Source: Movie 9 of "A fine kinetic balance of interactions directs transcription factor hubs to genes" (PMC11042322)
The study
The authors image living Drosophila embryos in the early nuclear cycles (12-14) by lattice light-sheet microscopy. They study how the transcription factor Zelda gathers in local high-concentration regions, called hubs, in the nucleus, and compare normal Zelda with mutant forms.

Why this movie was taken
It is an example of the image analysis used to find hubs in 3D over time. The embryo carries normal Zelda tagged with mNeonGreen at its own gene (mNeonGreen-ZLD), shown in gray; the round bright objects are nuclei. The hub masks found by the software are laid over the gray in a fire colour table (purple/red, also pink to pale yellow in the frames). They are computed, not a second fluorescent marker, and the paper does not say what the different mask colours mean. Single panel. The nuclear cycle is not stated. The printed clock runs from 0 to 22.12 s; volumes were taken about 5.53 s apart, so the 100 video frames probably cover only about five time points. Scale bar 2 µm.

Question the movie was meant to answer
Which parts of each nucleus does the software mark as Zelda hubs, and how do the marked regions compare with the gray signal over time?

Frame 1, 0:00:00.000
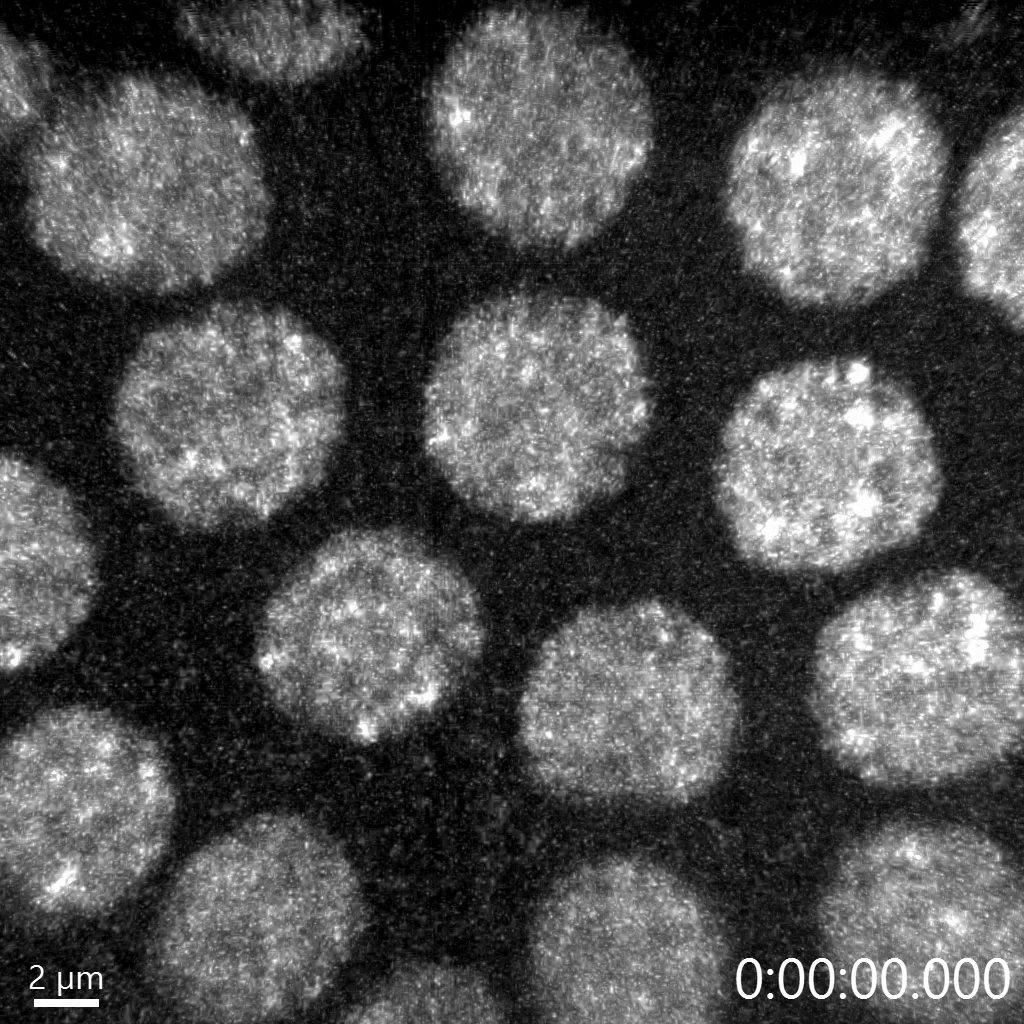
This is the surface of a living syncytial Drosophila embryo, where nuclei share one cytoplasm and divide quickly, without complete cell membranes between them. Zelda, a maternally supplied pioneer factor, binds its DNA motifs across the genome, helps open the chromatin and so prepares early zygotic genes for transcription. In earlier live-imaging work, individual Zelda molecules stayed bound for only seconds, yet the protein collected in local hubs that probably raise binding-site occupancy for Zelda and other factors such as Bicoid.

Here the nuclei are in interphase: mNeonGreen-ZLD fills rounded nuclei, about 7 µm across, and is scarce in the cytoplasm, as expected with import active and envelopes closed. Zelda is known to leave mitotic chromosomes and return as nuclei re-form. The roughly 9 µm spacing suggests cycle 13, though that is a guess.

Within each nucleus Zelda is uneven, with fine granules over a diffuse pool and a few brighter foci or short patches, several near the nuclear edge. Nuclei differ in how many strong foci they show, partly perhaps because each is cut at a different depth. No hub masks are drawn yet; the test is which of these graded enrichments the software will call hubs, and whether they persist over seconds.

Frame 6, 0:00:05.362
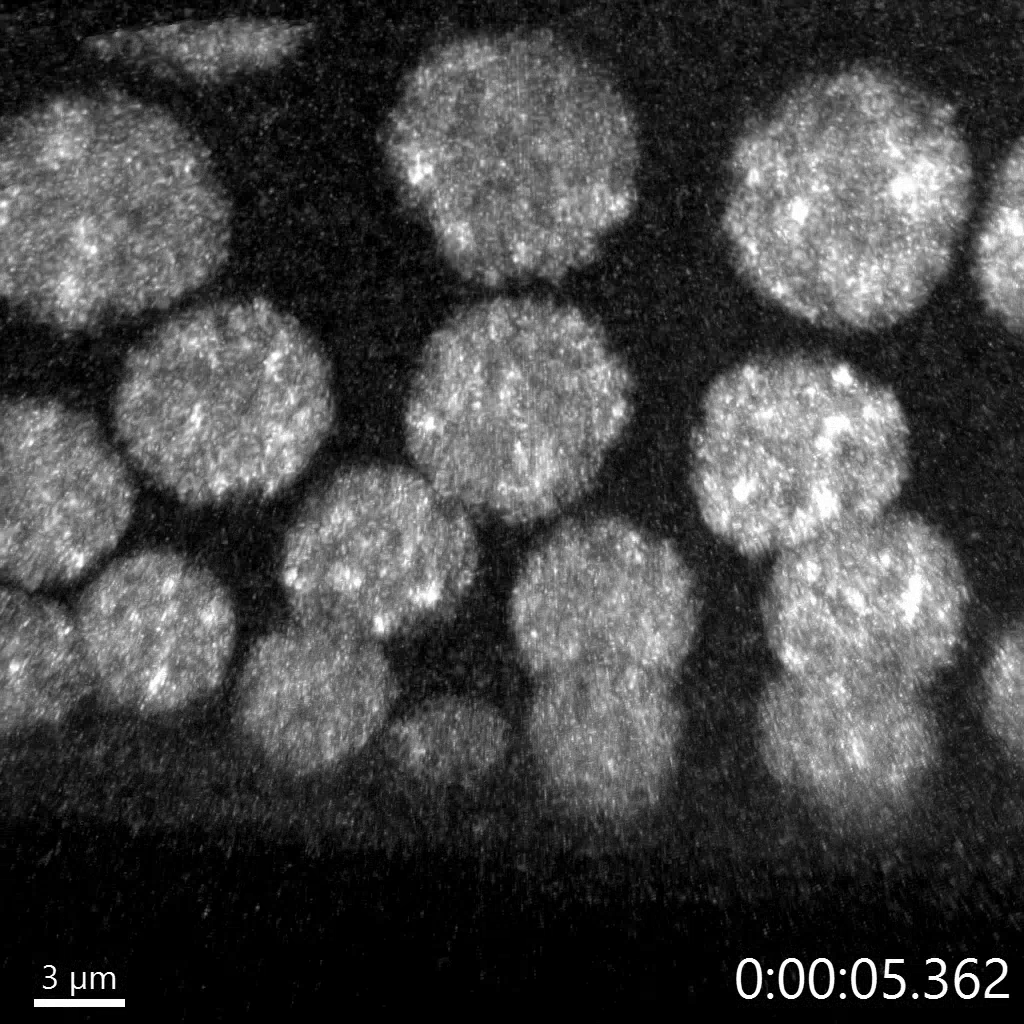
The nuclei have not moved, divided or merged. The view is tilting around what is probably still the first recorded volume, since the clock has not reached the next one at about 5.5 s. The apparent contact between neighbours is overlap along the line of sight, and their size differences come from perspective.

The tilt shows a single layer of rounded interphase nuclei, with Zelda still concentrated inside them and only faint signal in the cytoplasm. My first note treated each nucleus as cut at a different depth, but this is a rendered 3D volume, so a focus at a nucleus's rim in projection need not lie at its envelope.

Recognisable enrichments, such as the short streak in one nucleus and the bright clusters in its more strongly labelled neighbours, remain visible from this angle, so they are local concentrations within the nuclei rather than chance overlap. Nearby nuclei stay comparatively smooth, perhaps from real variation or weaker signal toward the volume's edge. This says nothing yet about hub lifetime, and no masks are drawn.

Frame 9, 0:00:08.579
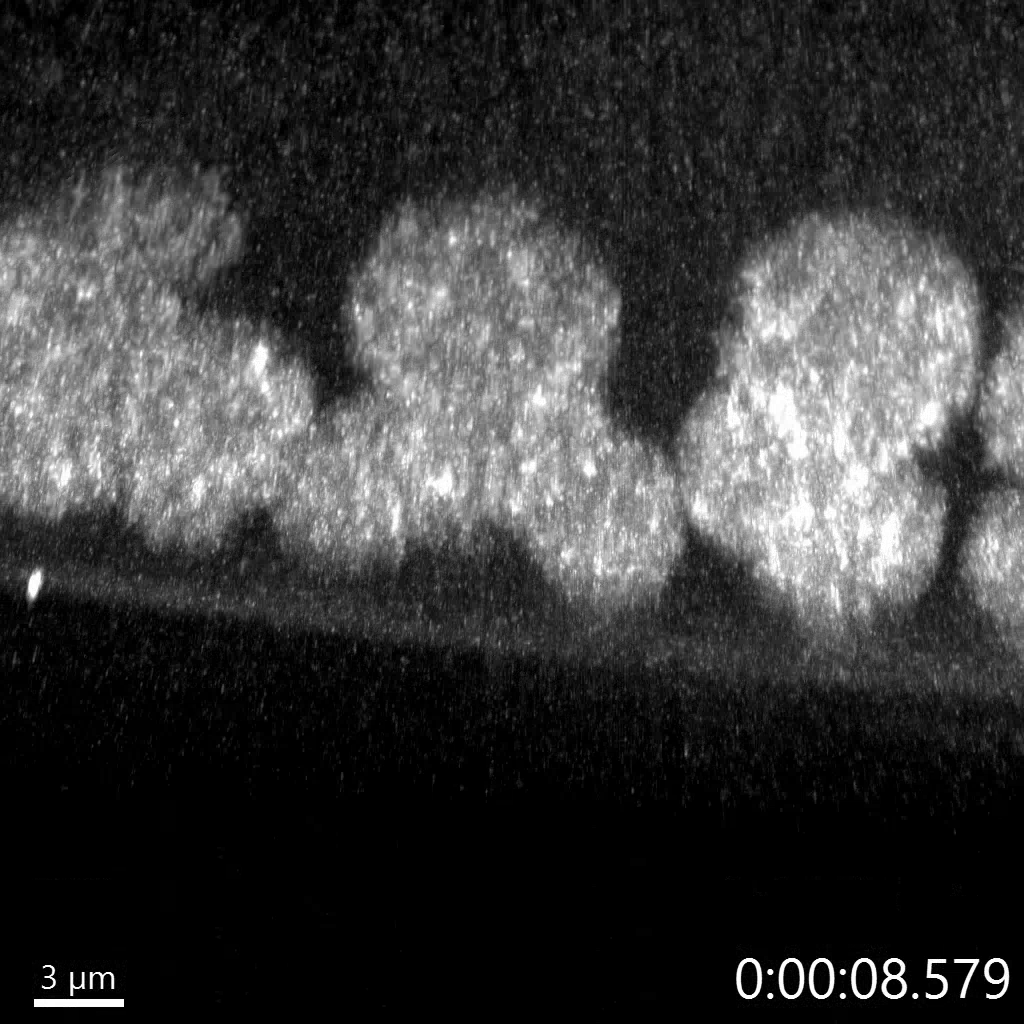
Zelda's enrichments rearrange as the second volume replaces the first, between 5.36 and 6.43 s, while the nuclei stay in interphase with Zelda concentrated inside them. A compact focus at the rim of one nucleus near the volume's edge, obvious in every view of the first volume, is gone at 6.43 s, although earlier tilts of similar size had not hidden it. Zelda may have dispersed or moved at that site, but noise and the changing view remain possible. Several foci in the strongly labelled nuclei also cannot be matched across this step, while a cluster in one of them can be followed from 6.4 to 8.6 s. Persistence within one volume shows only that the cluster is a real local enrichment, not how long it lasts.

A nearly side-on view shows the nuclei as one layer beside a faint margin, probably peripheral cytoplasm near the embryo surface. Their apparent merging is overlap along the line of sight, not fusion.

Granules look stretched along depth, probably from lower axial resolution, so this is not evidence of elongated hubs. The bright speck at the margin is outside nuclei and not a chromatin hub. No masks are drawn yet.

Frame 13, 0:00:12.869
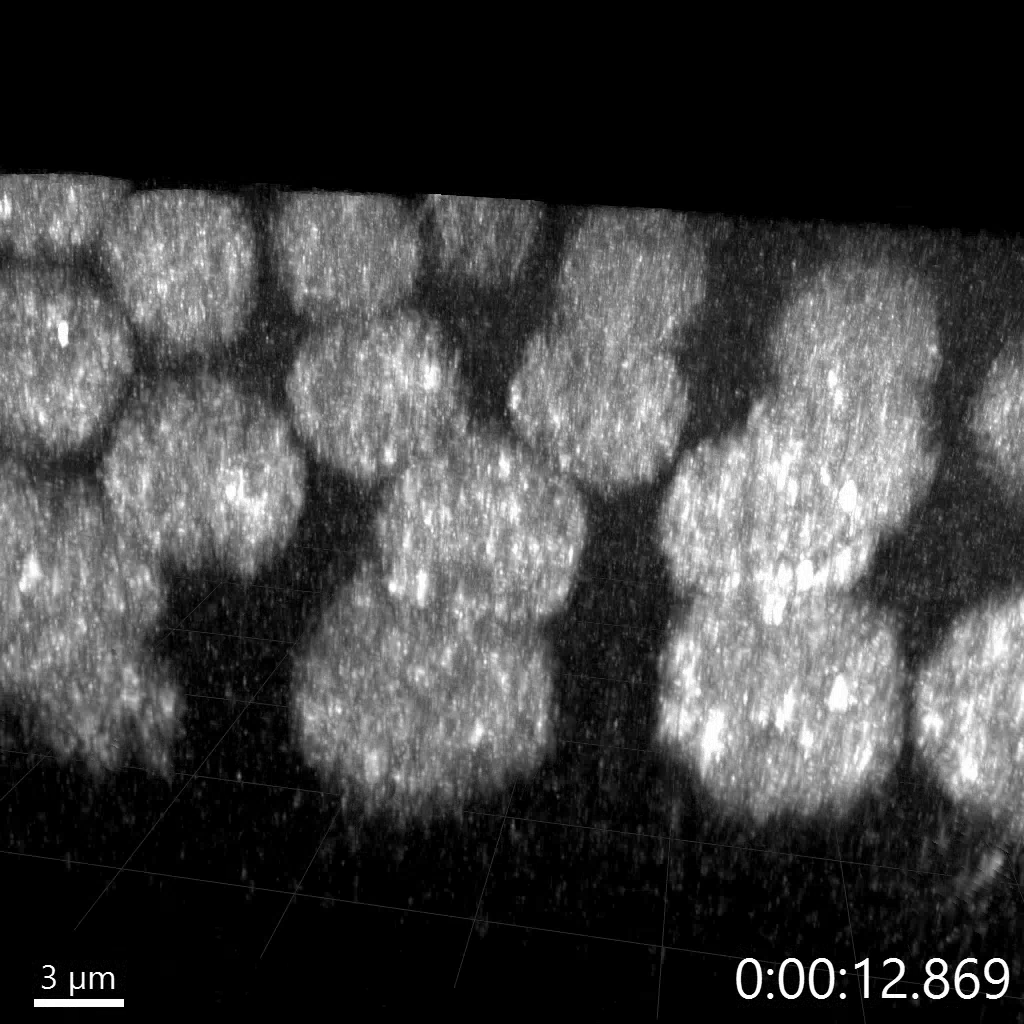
The nuclei remain in interphase, each holding a concentrated Zelda pool with little signal between them, so over about 13 s there is no sign of the dispersal expected at mitosis. The view has swung through edge-on to the opposite tilt, separating nuclei that seemed merged and confirming a single layer; the flat-topped nuclei are cut by the volume's edge.

Seen edge-on, Zelda foci lie at several depths within the most strongly labelled nuclei, so enrichment is not confined to one face of the nucleus. From the new side, one of these nuclei carries several discrete foci while a neighbour is mostly fine-grained with one compact focus.

The third volume probably began near 11.1 s. Large foci can be followed from 11.8 to 12.9 s, but that is likely one volume seen twice. Matching them to earlier foci is unsafe across this rotation, so hub turnover remains untested. Foci where nuclei overlap may also look brighter through summed signal. No masks are drawn.

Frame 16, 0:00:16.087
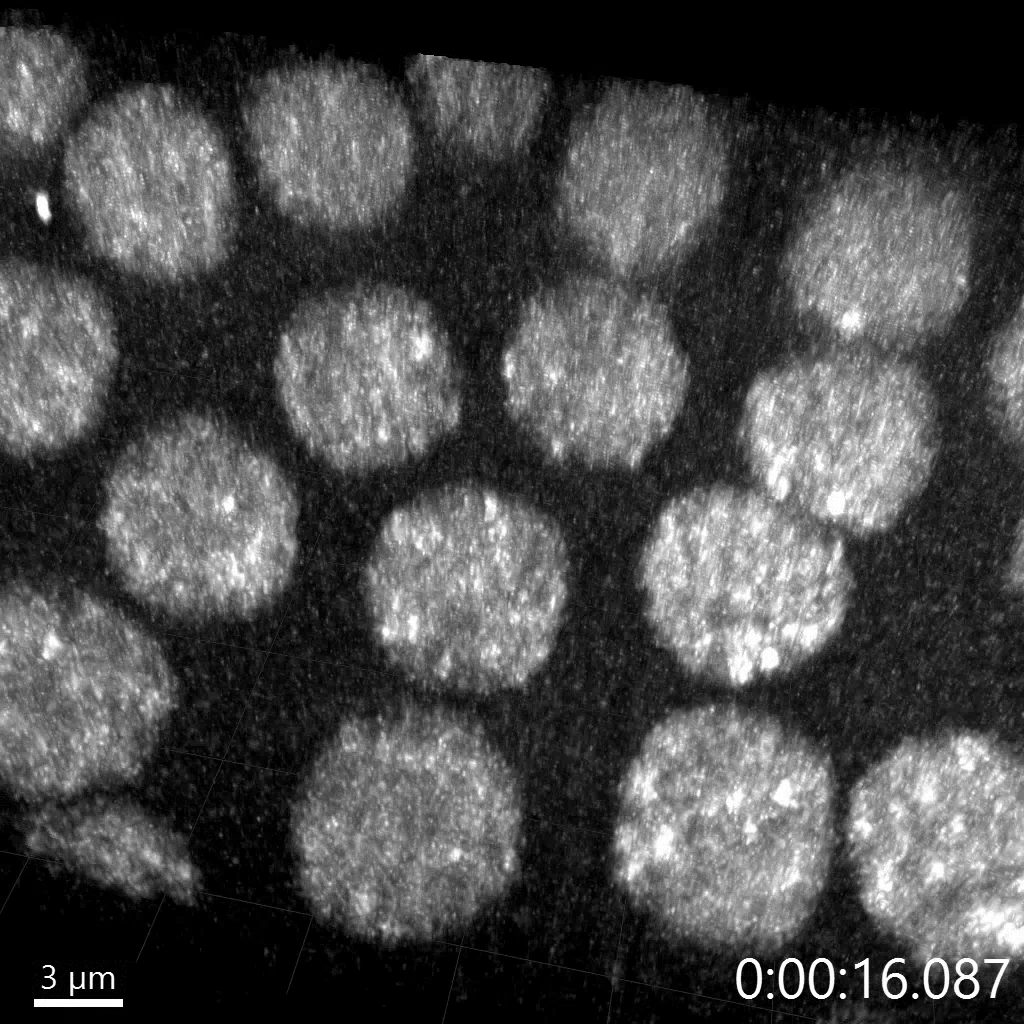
Zelda's distribution shows no clear change here. The same interphase nuclei keep their strong nuclear pool, and this is probably still the third volume, seen as the view swings back toward face-on. Foci that keep their arrangement, such as the compact focus, central patch and side clusters in one strongly labelled nucleus, are therefore the same snapshot from new angles, not evidence of long-lived hubs.

The new angle does settle where some enrichments sit. The bright group where two nuclei overlapped belongs to the edge of one of them and stays bright once they separate, so summed signal cannot be its main cause. Foci that looked drawn out edge-on now look more compact, supporting axial blur over elongated hubs. Zelda probably concentrates there on clustered binding sites, helped by weak protein interactions, though neither is visible here.

The very bright speck that had seemed to lie in a nucleus now lies in the space between nuclei, so it is not a chromatin hub. No masks are drawn yet.

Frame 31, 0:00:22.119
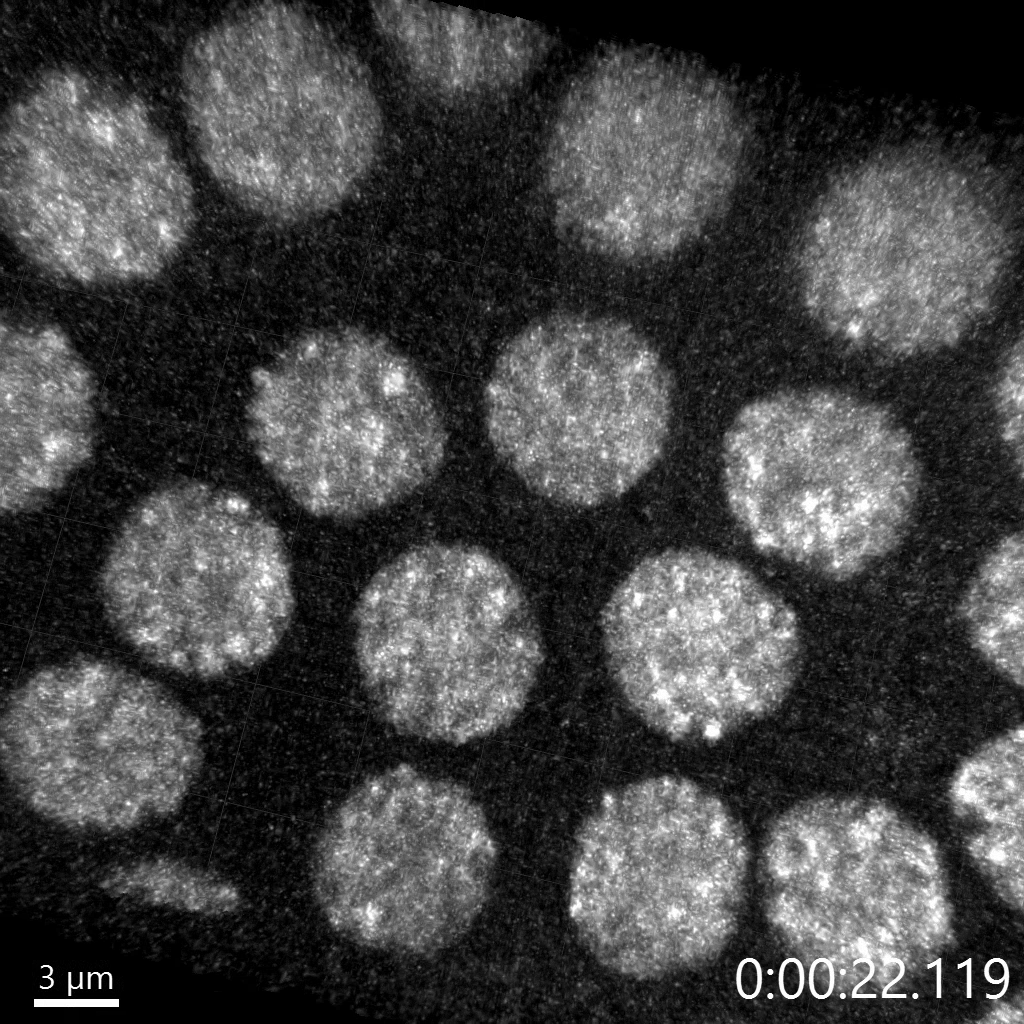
Zelda's enrichments rearrange in one step between 16.09 and 17.16 s, as the fourth volume replaces the third. The view tilts little there, yet the granular pattern inside each nucleus loses most of its match: its correlation is about 0.35, against about 0.84 just before and after and 0.26 between unrelated nuclei. Bright patches in a nucleus beside the strongly labelled one fade at this step, so viewing angle is an unlikely cause. Zelda exchange, chromatin motion and noise could each contribute.

A few sites seem to survive. A compact focus at the edge of one strongly labelled nucleus probably matches one of the paired foci there at 16.1 s, and a round focus near another nucleus's rim also seems to recur. If so, these sites were enriched at two times about 5.5 s apart. In other work, bound Zelda molecules stayed about 5.6 s on average in single-molecule tracking (PMC6307861) and far less by fluorescence correlation (PMC6281682), so this single interval fits molecular exchange without proving it.

From 17.16 s the same volume is shown throughout, and the clock stops at 22.119 s, just short of the fifth. The foci followed to that point are therefore one snapshot. Face-on, some nuclei show Zelda-poor pockets, possibly nucleolar or compact chromatin. The nuclei remain in interphase, and no masks are drawn yet.

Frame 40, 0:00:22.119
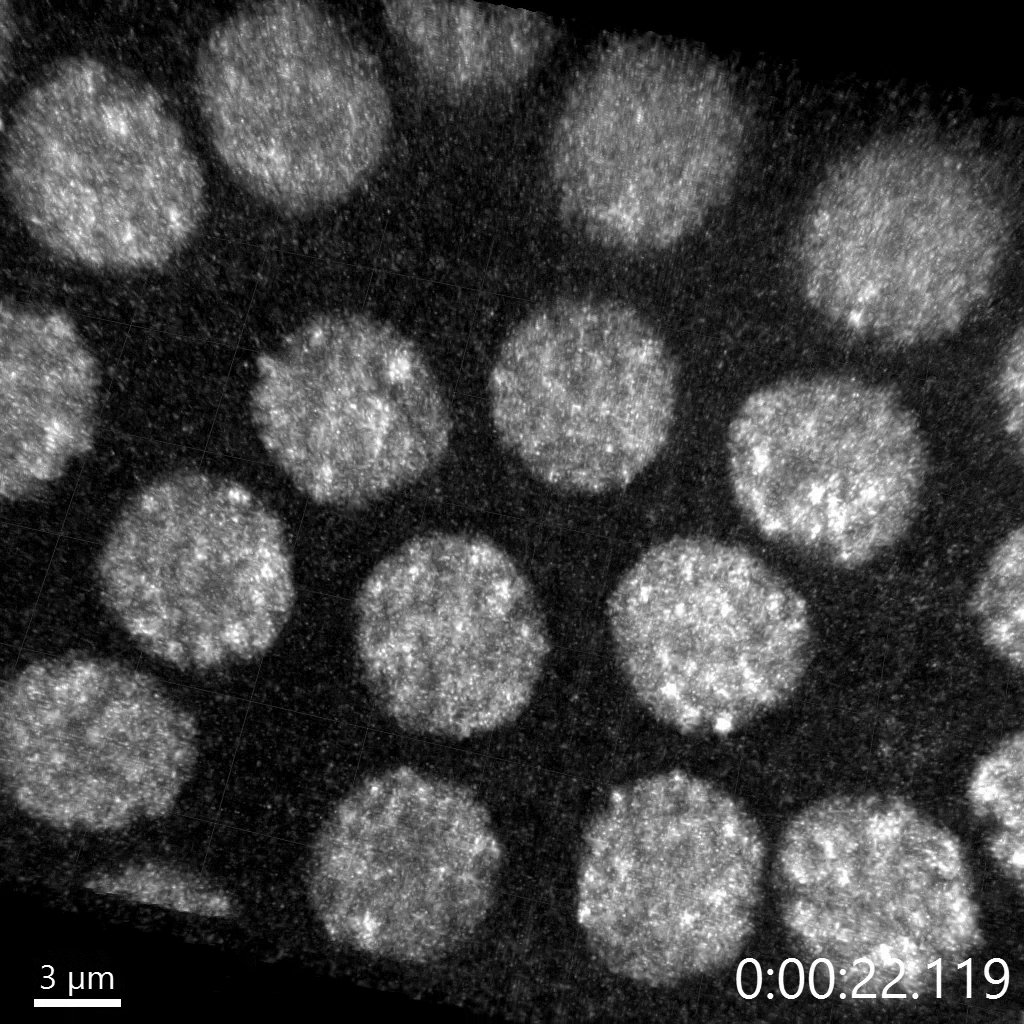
Zelda's distribution cannot have changed here, because the clock holds at 22.12 s and the same volume is only being tilted. The nuclei remain in interphase with their Zelda pool retained, and shifts in the granular pattern say nothing about binding, exchange or hub lifetime.

The tilt does help locate some enrichments. The compact focus at the edge of one strongly labelled nucleus travels with that nucleus, as does the round focus near the rim of another, so both probably belong to their nuclei rather than to the cytoplasm behind them. Other spots gain or lose a little prominence with angle alone, which is a reminder that a faint focus can be missed from one side.

One nucleus shows a Zelda-poor pocket bordered by stronger signal, which blurs as the view tilts. Chromatin open to Zelda may surround a compartment that excludes it, such as a forming nucleolus, but no marker identifies it. No hub masks are drawn yet.

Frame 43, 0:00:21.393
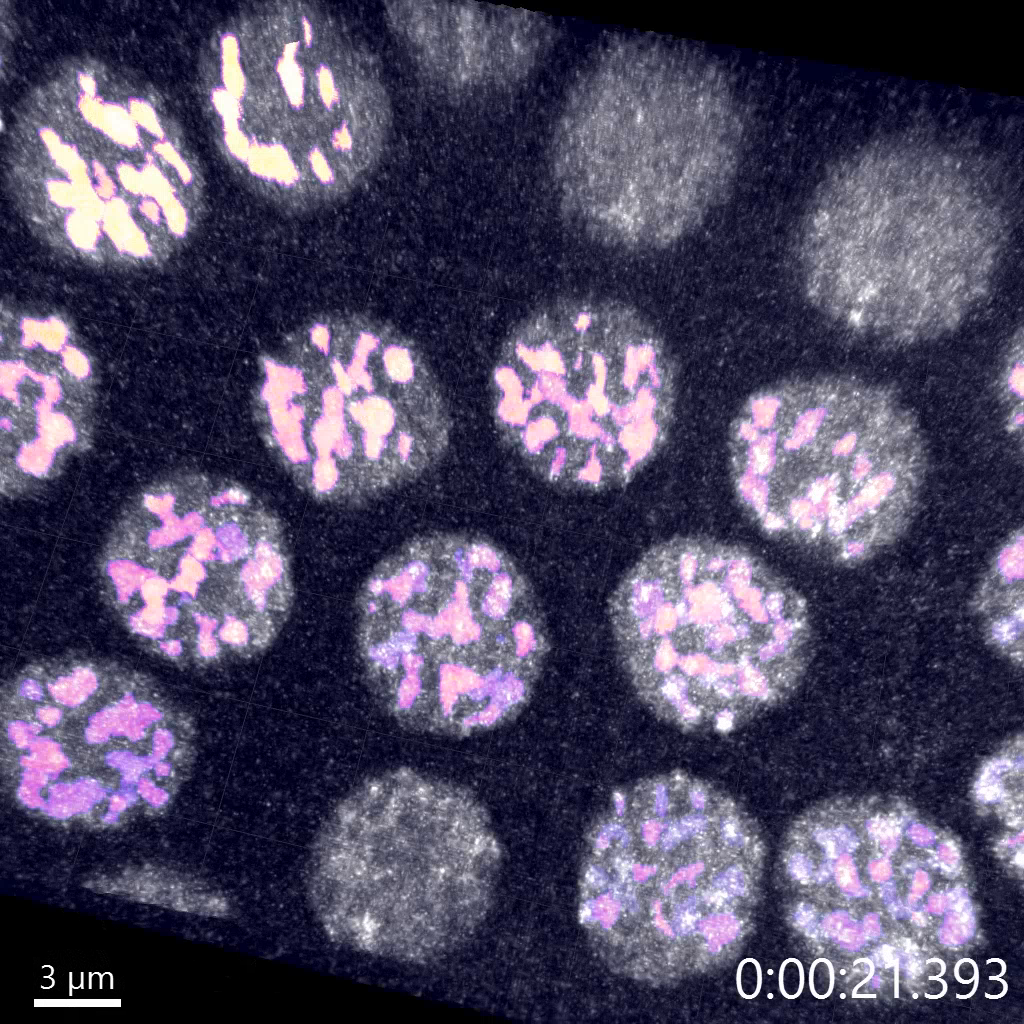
Zelda's nuclear pattern has not changed. The clock steps back to 21.39 s, which is still the same volume, and the hub masks now appear over the same interphase nuclei in the same view, so masks and gray signal can be compared directly. The software marks many irregular, often joined patches, covering about a third to two-thirds of each analysed nucleus in projection, so it treats Zelda enrichment as widespread. Some merging probably comes from hubs overlapping in depth.

The masks follow local enrichment only modestly: the gray signal is about 10 to 30% brighter inside them than elsewhere in the same nucleus. The round focus near one nucleus's rim is marked, and the Zelda-poor pocket in another stays largely clear. A fairly smooth nucleus also carries large masks, suggesting a threshold relative to each nucleus. The compact edge focus shows only a faint coloured fringe, so it may be marked, because very bright Zelda signal whitens the overlay.

Three largely visible nuclei have no masks despite bright spots in them, probably because the analysis excluded them, not because they lack hubs. Mask shade does not track Zelda brightness and may be only an object label.

